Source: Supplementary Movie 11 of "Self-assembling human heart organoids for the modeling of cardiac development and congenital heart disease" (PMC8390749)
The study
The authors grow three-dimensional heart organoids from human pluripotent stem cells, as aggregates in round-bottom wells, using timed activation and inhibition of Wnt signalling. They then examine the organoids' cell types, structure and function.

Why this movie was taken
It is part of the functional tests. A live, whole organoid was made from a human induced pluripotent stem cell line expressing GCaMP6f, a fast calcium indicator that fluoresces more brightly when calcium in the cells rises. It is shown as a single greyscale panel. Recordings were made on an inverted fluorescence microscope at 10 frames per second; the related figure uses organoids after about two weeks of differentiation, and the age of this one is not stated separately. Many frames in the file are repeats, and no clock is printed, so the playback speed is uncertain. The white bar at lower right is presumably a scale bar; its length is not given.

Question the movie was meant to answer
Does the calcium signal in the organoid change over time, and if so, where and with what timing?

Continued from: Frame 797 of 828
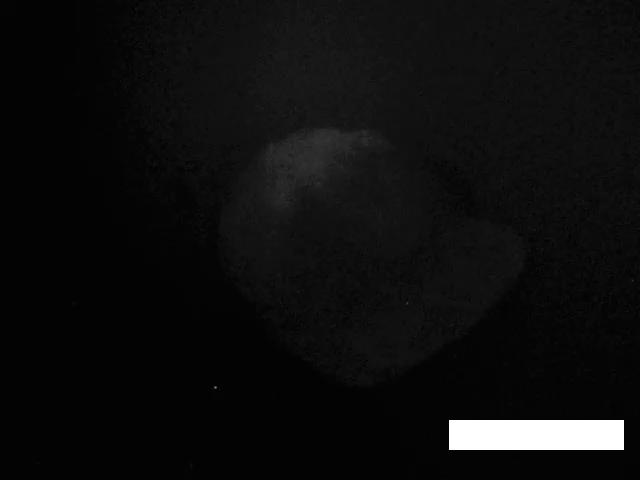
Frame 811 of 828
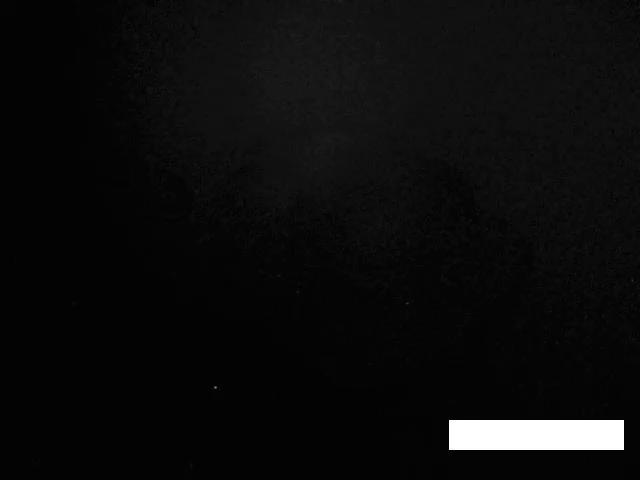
The organoid clears its seventh calcium transient and is almost back at rest. GCaMP6f keeps about a third to two-fifths of its peak rise at frame 799, 22–29% at frames 802–804, 6–14% at frame 809 and 4–9% at frame 811, some 25 frames after the peak. Body, lobe and crescent fade together, the crescent remaining visible longest because it started brightest. This matches earlier events, so SERCA and sodium–calcium exchange probably still remove calcium at their usual pace after two short cycles, again placing the variation in the pauses.

The fall looks stepwise only because each distinct image is held for three file frames; from one distinct image to the next it is smooth, with no halt in calcium removal.

No region stays raised or fires separately. Even at the shorter interval, the next peak would fall beyond frame 828, so this movie cannot show whether faster firing persists.

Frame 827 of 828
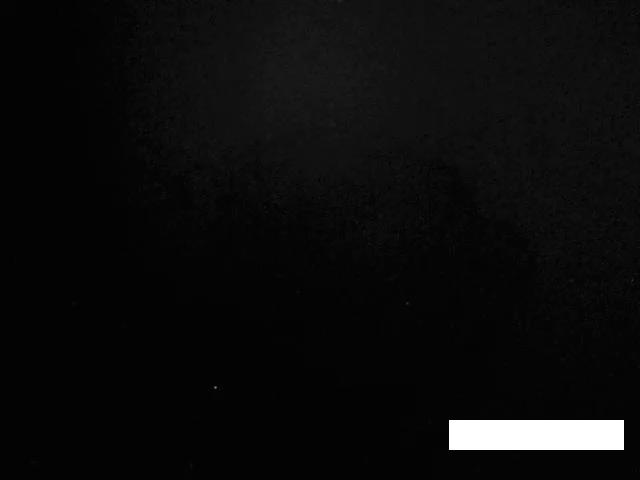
The organoid completes its seventh calcium transient and ends the movie at rest. GCaMP6f keeps only 2–6% of its peak rise at frame 816, roughly 30 frames after the peak, and about 1% or less by frame 827, when the tissue beside the side lobe again stands dark against the haze. Calcium removal, probably by SERCA and sodium–calcium exchange, therefore returns the muscle to its usual low level even after two short cycles.

Across the movie, the calcium signal does change over time: seven transients involve the whole visible body, strongest in the crescent, with intervals of 128, 128, 127, 137, 118 and 116 frames. The height and width of the transients stay nearly constant while the timing varies, which suggests a spontaneous pacemaker with a variable pause driving gap-junction-coupled cardiomyocytes. A slight, repeated order within the rise, with the body–lobe junction just ahead of the crescent, points away from the crescent as the origin without proving where activity starts. Contraction stays undetected, and the beat rate depends on whether every camera image was kept.

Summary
The organoid behaves as a spontaneously active, coupled tissue that raises and clears calcium in repeated whole-body cycles. GCaMP6f reports seven transients, with peaks near frames 32, 161, 288, 416, 552, 670 and 786. Most of each rise takes about 6 frames, the fall to a tenth of peak about 21–28, and a long low-calcium pause follows. The crescent along one edge is always brightest; the main body and side lobe respond within the same image or two and, relative to their own peaks, stay raised slightly longer.

In human stem-cell-derived cardiomyocytes, calcium entering through L-type channels releases more through ryanodine receptors, and SERCA refills the store [PMC3069979]; sodium–calcium exchange helps clear it. That sequence fits the fast rise and slower fall. GCaMP6f also shapes the fall, since it releases calcium with a half-time of about 0.06 s at 37 °C but 0.3 s at 20 °C [PMC5138832]. Gap junctions probably spread the activity from a pacemaker group, but neither is visible here. Intervals are 128, 128, 127, 137, 118 and 116 frames. The organoid ends at rest at frame 827.

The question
Yes, the calcium signal changes repeatedly, and it does so everywhere in the visible organoid. Rest at frames 1 and 827 contrasts with raised calcium at 173, 427 and 683, when the crescent looks brightest but all regions still keep some 35–50% of their peak rise. Onsets at frames 281, 407, 545 and 779 show all regions rising together, so no independent domain is resolved. Each distinct image is held for three file frames; if these are consecutive camera images taken at 10 per second, the intervals are about 3.9–4.6 s, or roughly 14 beats per minute. That conversion fails if images were left out, although the unchanging shape of the transients gives no sign of it. The movie does not resolve single cells, the site of origin or contraction.

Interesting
1. The crescent is strongest in all seven events, with a dimmer pocket beside it. It may hold more cardiomyocytes, more reporter or tissue nearer focus, and the pocket could be a cavity or non-muscle tissue. Its transient is also narrower, about 17 frames at half height against about 19 elsewhere. The pattern is certain, its cause is not. Optical sectioning, followed by troponin and reporter staining of the same organoid, would separate these.

2. Pauses vary while the transients look alike: height changes by about 3% and width by less, but intervals spread by about 6%, with one long pause and then two short ones. The pacemaker's approach to threshold may fluctuate or its rate may be rising late in the movie. Uneven frame repetition is ruled out, so confidence is fairly good, though six intervals are few. Long timestamped recordings, then with ivabradine (blocks pacemaker current) or ryanodine, would test it. About 14 beats per minute, if right, is slow beside the 1–2.5 Hz reported for some later-stage heart organoids [PMC10716495]; age, line or temperature could explain that.

3. Crescent, body and lobe rise almost together, suggesting electrical continuity across the organoid. The junction of body and side lobe nevertheless reaches half its peak about one file frame before the crescent in all seven events, and the lower tip trails. This suggests activity arrives from the lobe side, but it is a fraction of one camera image and could be distorted by depth and scatter, so confidence is low to moderate. Faster calcium or voltage imaging with optical sectioning, before and after a gap-junction blocker, could confirm it.

